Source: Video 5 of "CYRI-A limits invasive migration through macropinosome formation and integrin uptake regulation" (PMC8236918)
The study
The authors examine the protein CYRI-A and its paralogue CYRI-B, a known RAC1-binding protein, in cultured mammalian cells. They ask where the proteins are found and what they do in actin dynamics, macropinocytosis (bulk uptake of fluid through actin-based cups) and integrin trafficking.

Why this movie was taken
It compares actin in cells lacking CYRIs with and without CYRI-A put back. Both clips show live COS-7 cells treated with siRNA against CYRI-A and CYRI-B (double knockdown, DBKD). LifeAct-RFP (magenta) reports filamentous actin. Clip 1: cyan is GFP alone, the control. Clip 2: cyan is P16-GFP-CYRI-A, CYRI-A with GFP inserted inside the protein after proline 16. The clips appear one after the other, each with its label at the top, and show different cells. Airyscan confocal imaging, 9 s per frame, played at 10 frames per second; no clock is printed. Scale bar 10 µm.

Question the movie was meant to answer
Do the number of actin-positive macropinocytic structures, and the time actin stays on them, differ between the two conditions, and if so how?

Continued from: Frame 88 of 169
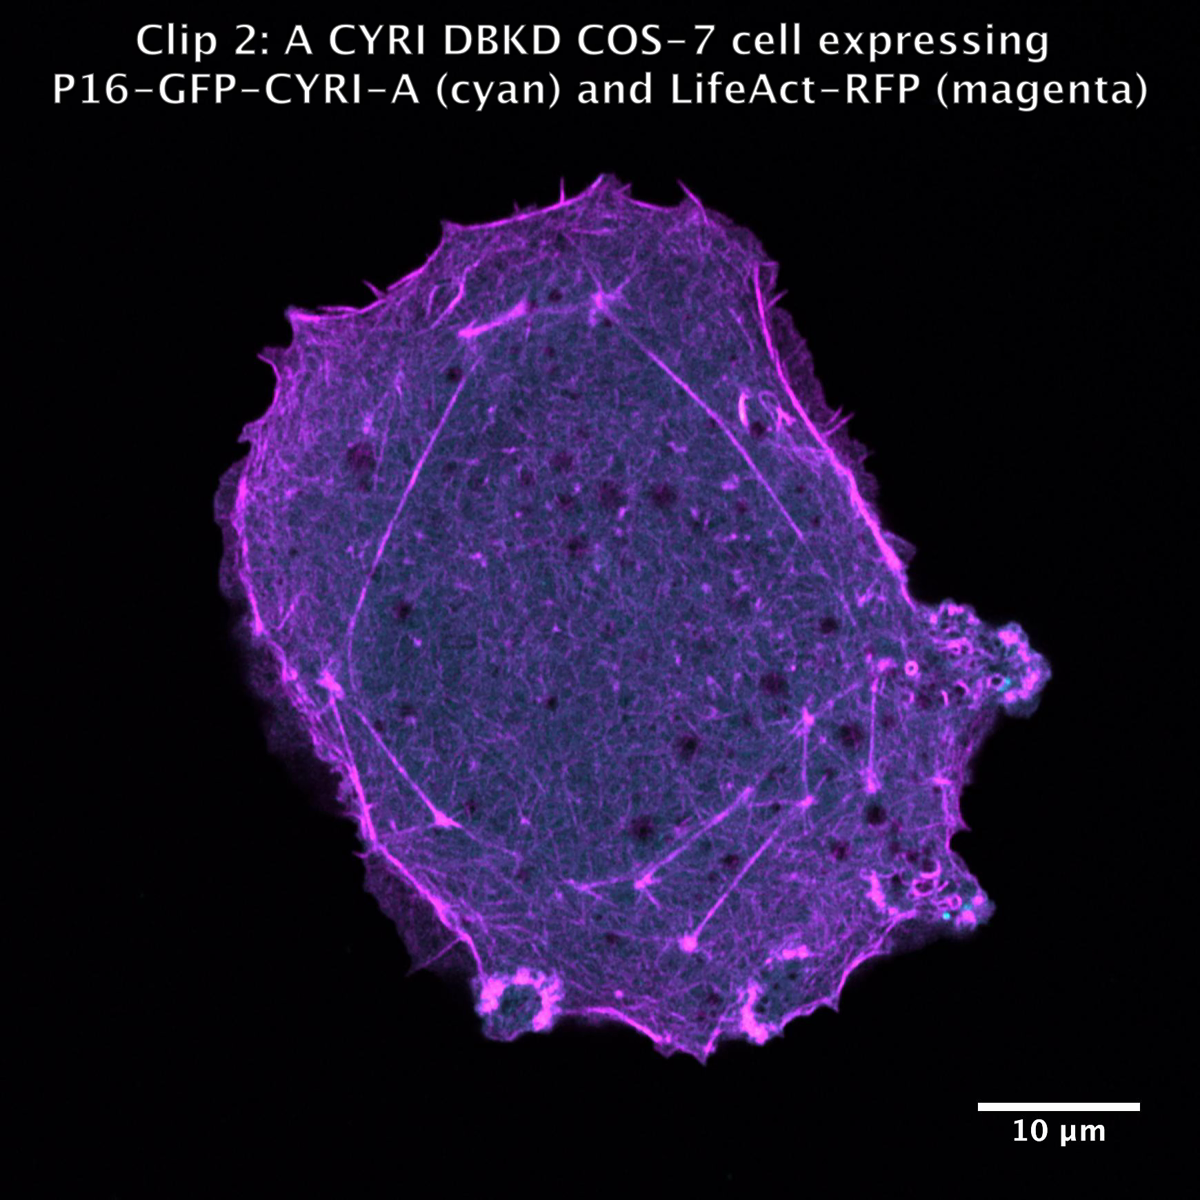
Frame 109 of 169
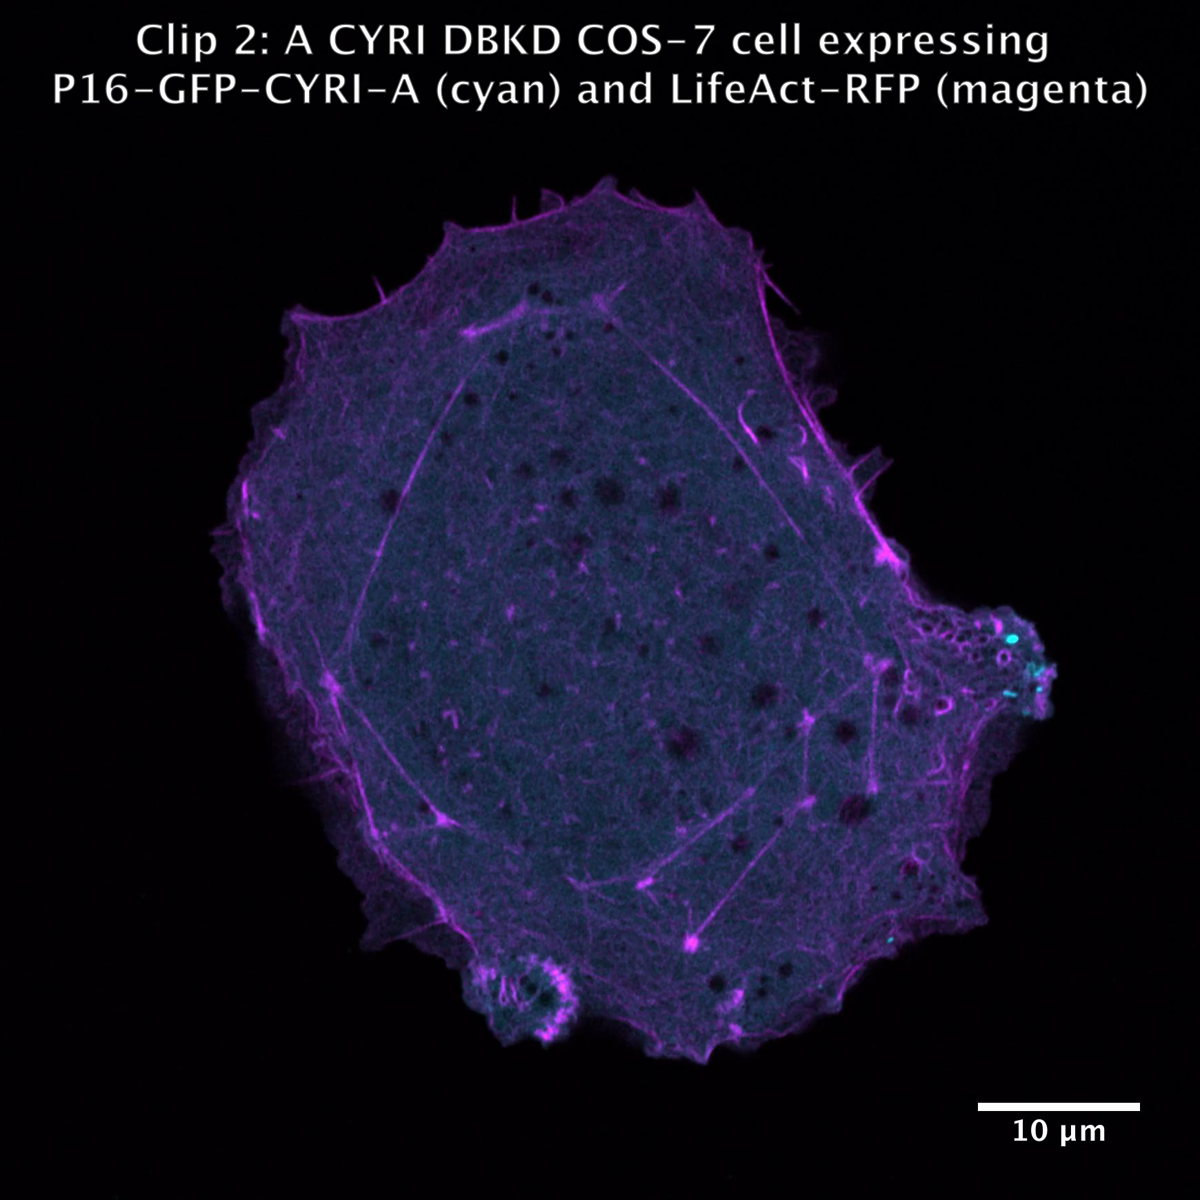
With CYRI-A present, this cell forms actin-coated compartments that CYRI-A has marked first. Near the upper protrusion's tip, a compartment just under 1 µm across lights up with CYRI-A for about 20 s; as CYRI-A leaves, a LifeAct ring outlines it and is strong by the end of the interval. At the lower protrusion, a smaller CYRI-A ring also comes first: LifeAct appears around it while CYRI-A is declining, then fades over about a minute. CYRI-A therefore peaks before these coats rather than as they are lost, although weak or earlier actin under the bright CYRI-A signal cannot be excluded. This could be a second round of actin assembly on new vesicles.

Older rings differ. One beside the upper protrusion keeps its LifeAct for about 70 s, then dims over some 30 s while its GFP-poor lumen is still visible, so actin shedding fits better than a focus change. Another stays coated for at least 90 s. LifeAct dims across the cell, probably from bleaching, but the loops at the lower protrusion fade more than the stress fibres, leaving GFP-poor vesicles with weak rims. That site then flattens as lamellipodia spread along the neighbouring edge.

Other CYRI-A bodies at the upper tip last up to a minute or more. One actin rosette persists and gains curved inner strands; the other shrinks to a patch beside uncoated vesicles, so the two probably differ in stability.

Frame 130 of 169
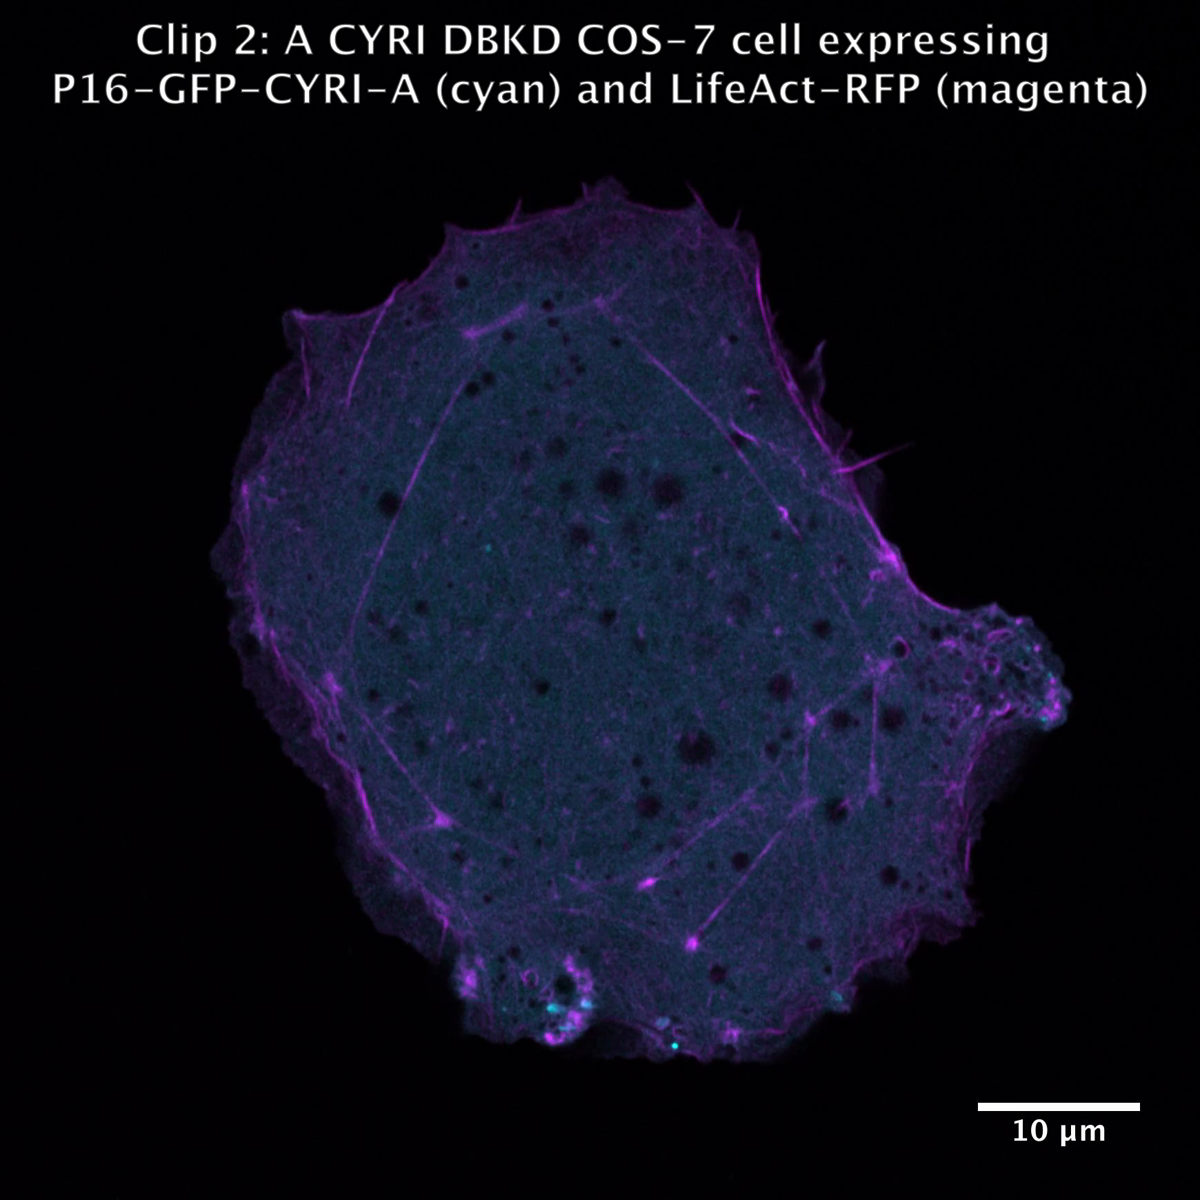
With CYRI-A present, this cell keeps coated rings for one to two minutes, and some vesicles outlast their coats. The ring that formed where CYRI-A had just been stays strongly coated for at least 110 s, while CYRI-A on it is already gone, and moves inward by about 1 µm; after that it dims and I lose it among its neighbours. At the base of the crowded upper protrusion, another ring, about 1 µm across, keeps a rim for at least 90 s. Near the lower corner, by contrast, a GFP-poor vesicle with actin curling against it loses that signal within about a minute, yet stays visible and shifts inward by a micron or two, which leaving the focal plane cannot explain. Sealing was not seen, so these are coat lifetimes on probable, not proven, macropinosomes.

CYRI-A spots at the upper protrusion's tip fade early, while others come and go at the rosette. One of these lasts about 70 s and is not followed by a LifeAct ring in this plane, so CYRI-A recruitment, possibly to active RAC1, does not always precede a visible coat. The rosette opens into a crescent facing a second actin patch, with GFP-poor vesicles between them, making an uptake-related site more plausible. Lamellipodia still extend and fold along the lower corner, so CYRI-A does not abolish protrusion.

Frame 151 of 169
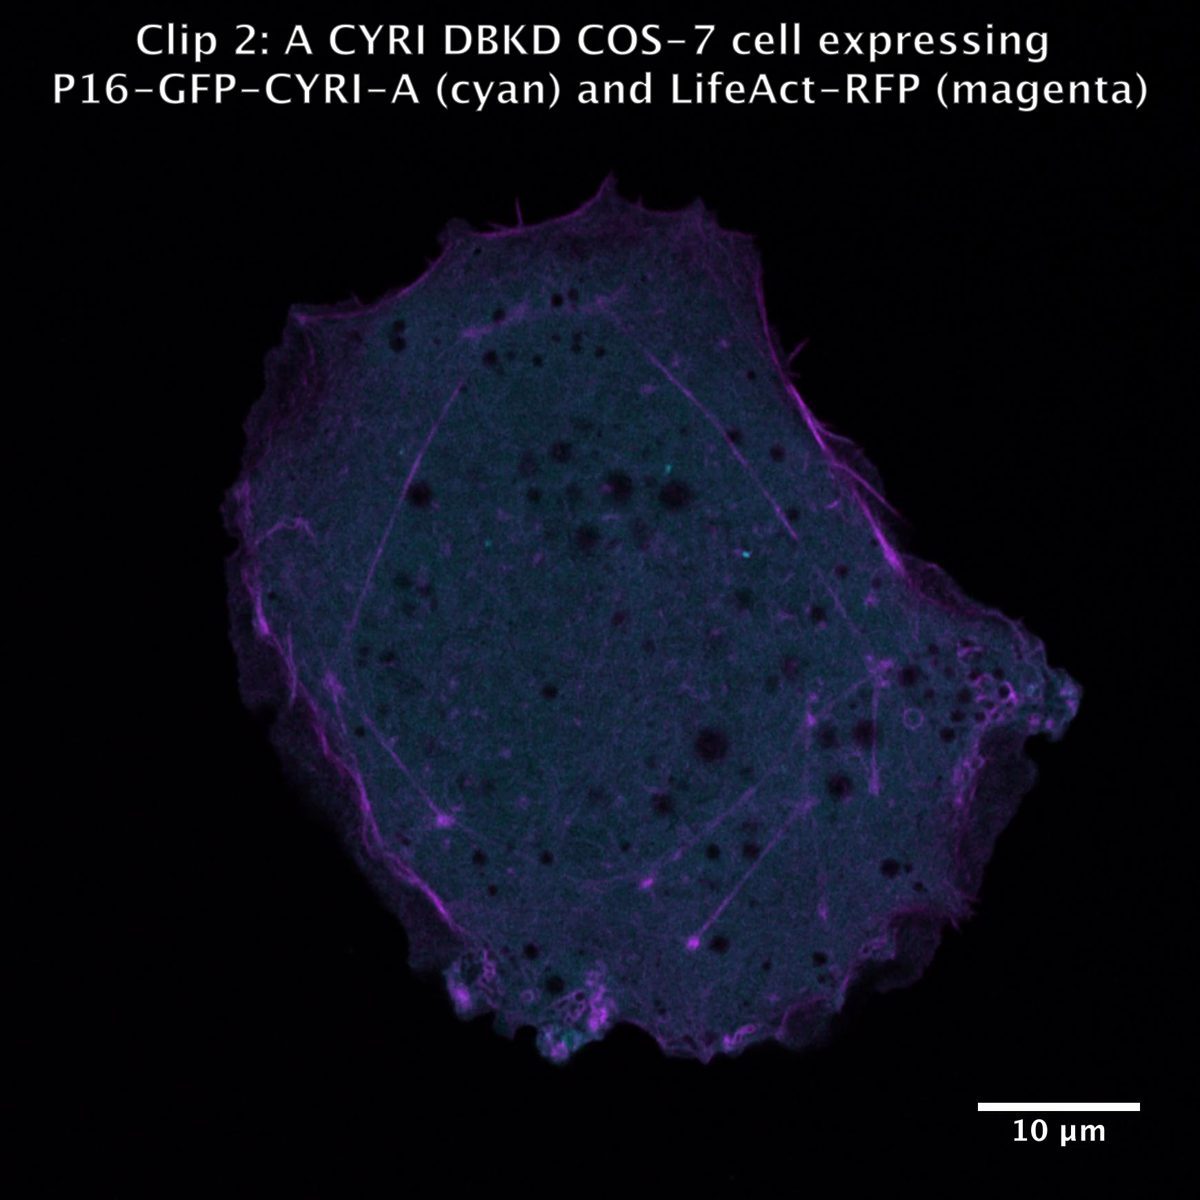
CYRI-A now lights a larger compartment at the lower-right margin, placing it on the membrane of a probable uptake vesicle. A weak CYRI-A patch flares into a bright cluster and settles within about 20 s into two touching bodies, which last about a minute. The smaller is then lost, and the larger becomes a single CYRI-A ring just under 1 µm across around a dimmer lumen, fading over roughly another minute. No LifeAct coat forms on the larger one, although short actin strands appear beside it where the smaller body had been. CYRI-A therefore need not be followed by an actin ring; it may be binding active RAC1 there and limiting further assembly, but nothing here reports RAC1.

At the upper protrusion, CYRI-A streaks fade while LifeAct-lined rings remain crowded, and uncoated GFP-poor vesicles sit beside them, consistent with successive stages of uptake. A larger, faint LifeAct ring, just over 1 µm across, lies free in the cytoplasm behind them. It assembles from an arc over about a minute, well away from the edge, then persists, and its interior does not exclude CYRI-A. It is therefore not an obvious fluid-filled vesicle arriving from the margin, and could be cortical actin or lie around a vesicle outside the plane. The lower rosette and neighbouring patch now contain clustered small loops, weakening the podosome-like reading. Lamellipodia widen on both sides of the protrusion, so RAC1-driven spreading probably continues.

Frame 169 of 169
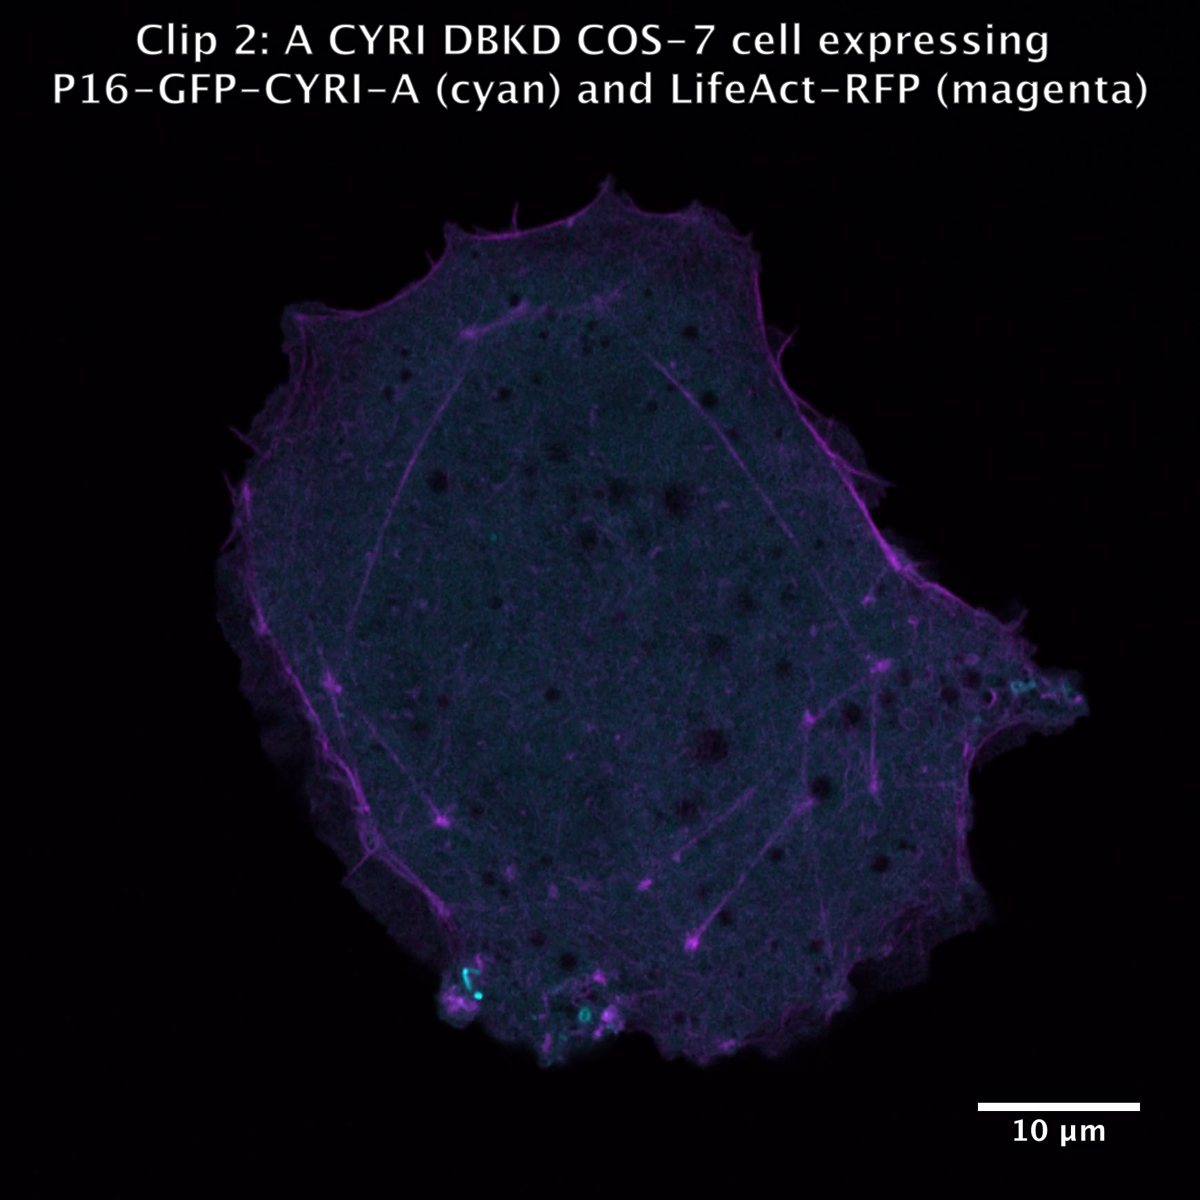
CYRI-A now marks several compartments, with a different form at each site. At the lower rosette it outlines an actin-poor compartment about 1.4 µm long for some 80 s; as that outline fades, a second bright body appears beside it and the two overlap briefly, so these are probably successive compartments. The second shrinks to a small ring by the end. At the neighbouring actin patch, CYRI-A first overlaps LifeAct, fades, then returns at the patch's inner side as a hooked, tubule-like streak about 2 µm long with a round spot at its foot. That would fit membrane retrieval by tubulation, though no connection to a vesicle is resolved.

Timing relative to actin varies. At the upper protrusion, one CYRI-A body lasts about a minute while a LifeAct ring rises around it and outlasts it. Beside the withdrawing lamellipodium, however, an actin-lined loop is present before CYRI-A flares on it for about a minute. CYRI-A thus accompanies actin remodelling in more than one order, and local RAC1 inhibition remains a guess.

LifeAct rings at the upper protrusion become fewer and dimmer, leaving crescents and many uncoated vesicles, while the faint free ring persists throughout. Uptake with actin shedding is plausible here, whereas I could not follow any coated ring inward in the control. These two cells alone cannot establish a difference in structure number or actin lifetime; that needs counts across cells.

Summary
Active RAC1 recruits Scar/WAVE, which drives Arp2/3 to build branched actin for lamellipodia and cups. A cup that becomes a macropinosome must seal and remodel that actin. Earlier work places a transient rise of CYRI-A at cup closure, followed by a fall in RAC1 signal, and finds that CYRI loss spares ruffling but impairs cup resolution [PMC10212538].

The CYRI-depleted control cell (about 12 min) keeps protruding around most of its edge while its stress fibres barely move. Loops beside the long process collapse within about 90 s, leaving only a small uncoated vesicle that moves inward. The best ring keeps LifeAct for 90–100 s, then vanishes within 9–18 s, leaving its inner wall as a strand behind a new lamellipodium, as an open cup or ruffle would.

The second cell, carrying CYRI-A (also about 12 min), concentrates actin loops and rings at a few marginal sites. CYRI-A appears there as spots, rings and larger bodies lasting from about 20 s to over a minute. On three followed compartments CYRI-A comes first and the LifeAct coat outlasts it; on another an actin-lined loop comes first, and some CYRI-A bodies gain no visible coat. Lamellipodia persist, so CYRI-A does not abolish protrusion.

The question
The movie answers this partly. The CYRI-A cell repeatedly shows actin-lined rings near its edge (frames 88–169), whereas the control gave one convincing ring and no coated ring that I could follow inward (frames 1–82). This direction fits CYRI-A promoting the formation or completion of macropinosomes.

Actin lifetime shows no clear difference here. In the CYRI-A cell, coats last about a minute on some compartments (frames 88–106, 158–164) and at least 90–110 s on others (frames 88–98, 107–122). The control ring lasted 90–100 s and probably never sealed, so it is not an equivalent structure. What differs is the ending: with CYRI-A some vesicles lose their coat while still visible (frames 96–100, 110–130), whereas the control ring collapsed. There is one cell per condition, the cells differ in shape and perhaps imaging plane, LifeAct fell by about a third in the first clip and two-thirds in the second, and sealing was never seen. Faster actin removal with CYRI-A is therefore possible but not shown.

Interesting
CYRI-A can precede a lasting actin coat on the same compartment (frames 94–104, 106–119, 155–164). This could be a second actin wave on new vesicles after RAC1 has been dampened at the cup. I am fairly sure of the order for the strong coats, less so for weak actin hidden under bright CYRI-A. A RAC1 sensor imaged with CYRI-A, LifeAct and dextran in volumes would test it.

CYRI-A forms a hooked, tubule-like streak at one site and large rings at another (frames 153–169). Tubules connected to vesicles are reported for CYRI-B in COS-7 cells [PMC11219039], so this could be membrane retrieval, perhaps carrying integrins. I am sure of the shapes, but no connection is resolved. Labelled integrin and a sorting nexin would help.

Uptake-like structures recur at two protrusions and two lower-margin rosettes (frames 88–169), with another CYRI-A burst at the lower-right margin (frames 129–147). Local lipid or RAC1 signalling may sustain hotspots, though some rosettes might be podosome-like. PIP3 sensors, dextran uptake and podosome markers would help.

The control cell is a broad disc protruding on nearly all sides, whereas the CYRI-A cell is smaller, with concave, bundle-lined edges. CYRI-A may confine RAC1 activity and so shape the cell. I am unsure, since COS-7 cells vary. Blind shape measurements and a RAC1 sensor across many cells, including a RAC1-binding-deficient CYRI-A, would test this.

